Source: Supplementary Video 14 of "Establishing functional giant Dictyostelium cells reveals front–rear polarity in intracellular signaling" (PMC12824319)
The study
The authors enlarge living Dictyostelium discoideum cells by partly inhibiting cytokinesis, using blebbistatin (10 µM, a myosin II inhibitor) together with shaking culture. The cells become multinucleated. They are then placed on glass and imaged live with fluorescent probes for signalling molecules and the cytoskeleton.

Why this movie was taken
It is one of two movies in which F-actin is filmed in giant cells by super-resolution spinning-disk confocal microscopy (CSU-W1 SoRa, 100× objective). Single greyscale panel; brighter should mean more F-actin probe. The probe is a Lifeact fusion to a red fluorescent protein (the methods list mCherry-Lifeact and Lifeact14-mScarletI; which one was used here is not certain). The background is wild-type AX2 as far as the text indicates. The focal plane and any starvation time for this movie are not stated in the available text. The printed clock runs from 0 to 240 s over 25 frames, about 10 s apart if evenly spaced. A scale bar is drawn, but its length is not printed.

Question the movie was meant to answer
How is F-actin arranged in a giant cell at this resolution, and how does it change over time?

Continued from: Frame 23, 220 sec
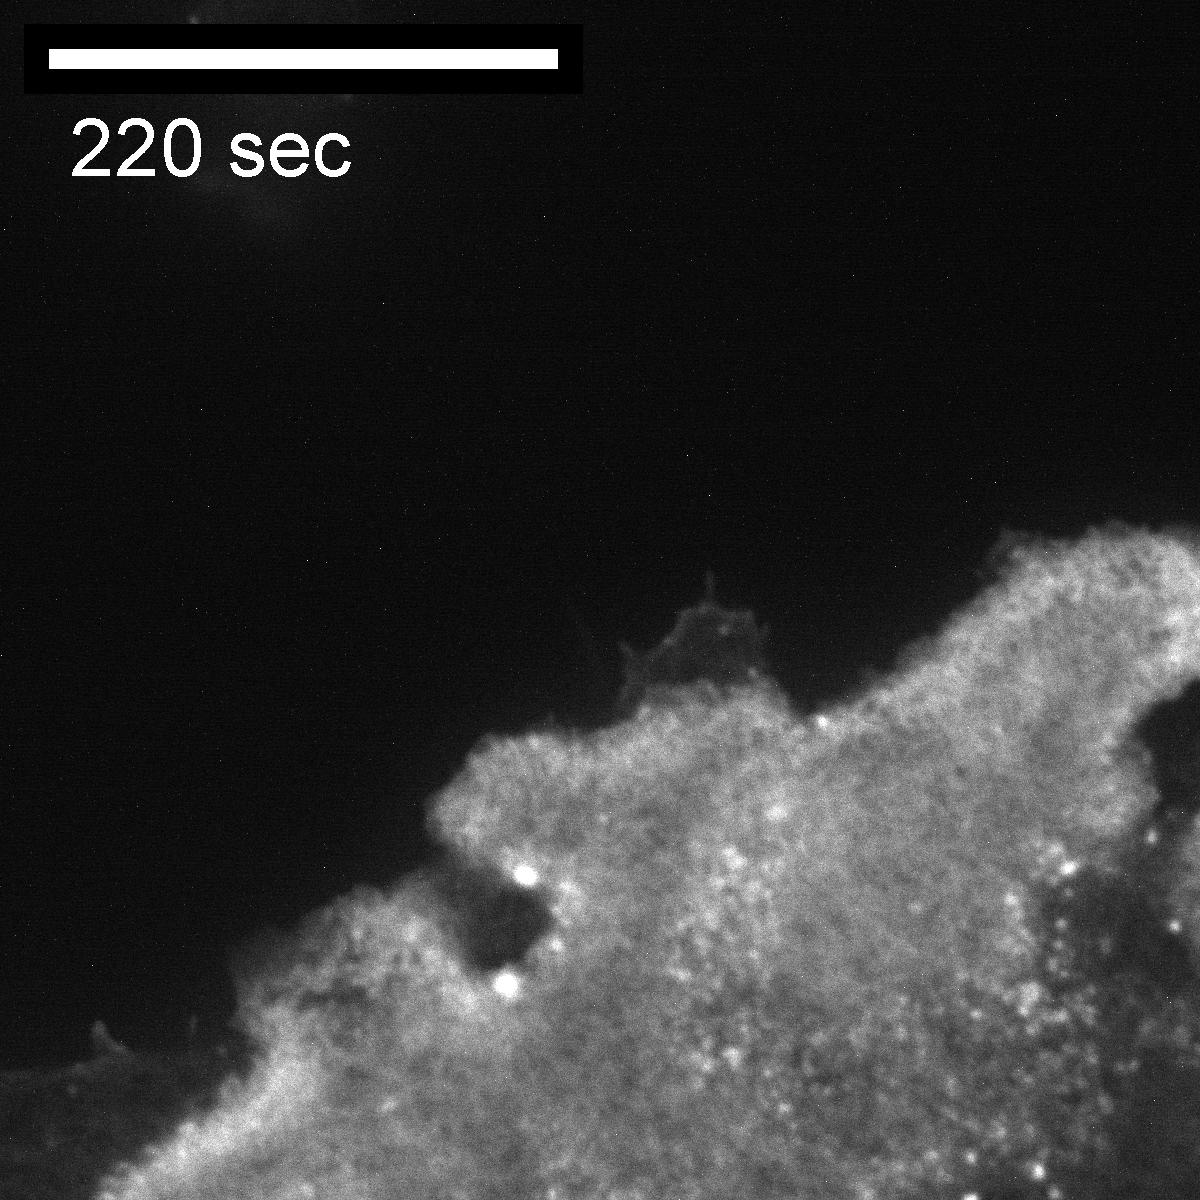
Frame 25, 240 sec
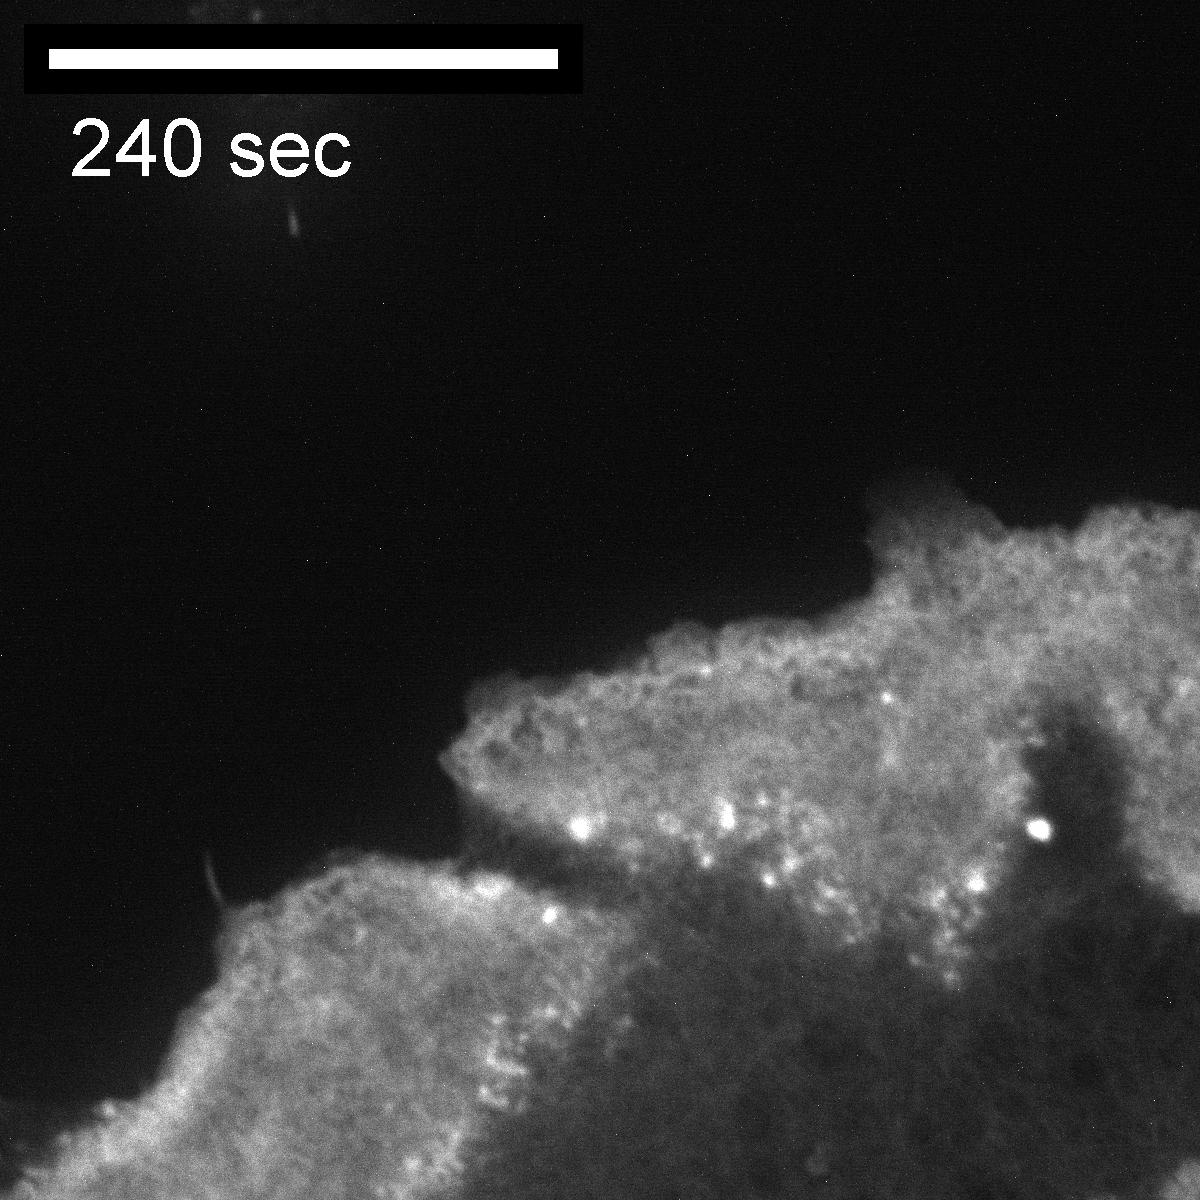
The second-generation wave completes its turn into a travelling band, clearing a wide area of basal cortex within 20 s. By 230 s the back is a belt of F-actin puncta around a growing actin-poor bay; by 240 s the interior keeps only a faint mesh, and puncta line the retreating back, as in the first round, with few at earlier sites. Clearing follows the first round's by about 150 s. Where a patch of cortex was seen to switch on twice, the second onset usually came 120–170 s after the first (median 140 s), which is consistent with a refractory cycle, though two rounds cannot establish a period.

At its front, the band overruns the last of the stalk by 230 s, then extends dim, scalloped lamellae from the upper margin. The lower-left front also advances, and on the right the band joins the neighbouring domain above the cleft.

The band breaks where the clearing meets the marginal notch. Faint cortex still spans that gap, so the wave has split, not visibly the cell. No cup closure appeared at the notch, making the cup reading less likely; local loss of actin or adhesion probably weakened the band there.

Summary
This giant cell's cortex behaves as an excitable sheet in which F-actin ignites, spreads, fuses and switches off locally. At 0 s, F-actin-rich marginal lobes coexist with a broad basal domain and a cluster of puncta, which by 20 s has grown into a second wave. The two fuse by 40 s, losing their rims where they meet but keeping the active membrane behind. From 60 s the interior breaks into puncta and clears, turning the sheet into a travelling band that pushes out the margin by 80 s. The band fragments from 100 s, and quiet edges between the remaining patches are drawn inward, leaving a capped stalk by 160 s. New waves ignite in the previously cleared interior from 110–130 s and one shrunken old patch re-expands from 160 s; they merge by 190 s and clear widely by 240 s, roughly 150 s after the first round. Where cortex was seen to switch on and off, it typically stayed F-actin-rich for 40–70 s. Arp2/3 nucleation under Ras/PIP3 control, known from other work, probably underlies this cycle, but neither was imaged.

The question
The movie answers partly. F-actin is arranged in zones: dense patches with ragged rims and dimmer centres (160 s), broad sheets (50 s), marginal bands with folds and thin lamellae (100 s), and quiet cortex with only a faint filamentous mesh (0, 240 s). The order of change is clear and seen twice: ignition, spreading, fusion, puncta, clearing, travelling band. Sites that fired twice did so about 140 s apart (median). Individual filaments within dense networks are not resolved. The unknown focal plane leaves basal waves, ruffles and cups hard to separate, the unlabelled scale bar prevents speed measurements, and two rounds in one partly visible cell cannot establish a period.

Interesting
1. Where waves meet, their fronts vanish but the active areas behind them merge (40, 190 s). This fits both the annihilation of colliding waves (PMC6413885) and the fusion of waves (PMC2851664) described in Dictyostelium: the fronts run out of quiet membrane, while the interior is probably still in its active phase. I am fairly sure of the merging, less of the reason. Imaging PIP3 or active Ras with Lifeact through collisions would test it.

2. Clearing passes through a zone of puncta (60–80, 210–240 s), but few individual puncta are found again 10 s later. They are probably brief bursts of actin, like the roughly 11 s puncta in the trailing part of waves in other giant cells (PMC6413885), rather than survivors of the old network. The authors' second F-actin movie of a giant cell shows similarly short-lived puncta in quiet cortex without a wave, so some could be clathrin-linked endocytic actin. Larger bright bodies at wave backs and holes may be something else. Faster imaging with clathrin and Arp2/3 markers would distinguish these.

3. The stalk shortens quickly only after its actin cap is lost (160–190 s), suggesting that the dense patch anchors the membrane against tension. This is one event, so my confidence is moderate. Interference reflection or traction imaging, or laser ablation of a cap, would test it.

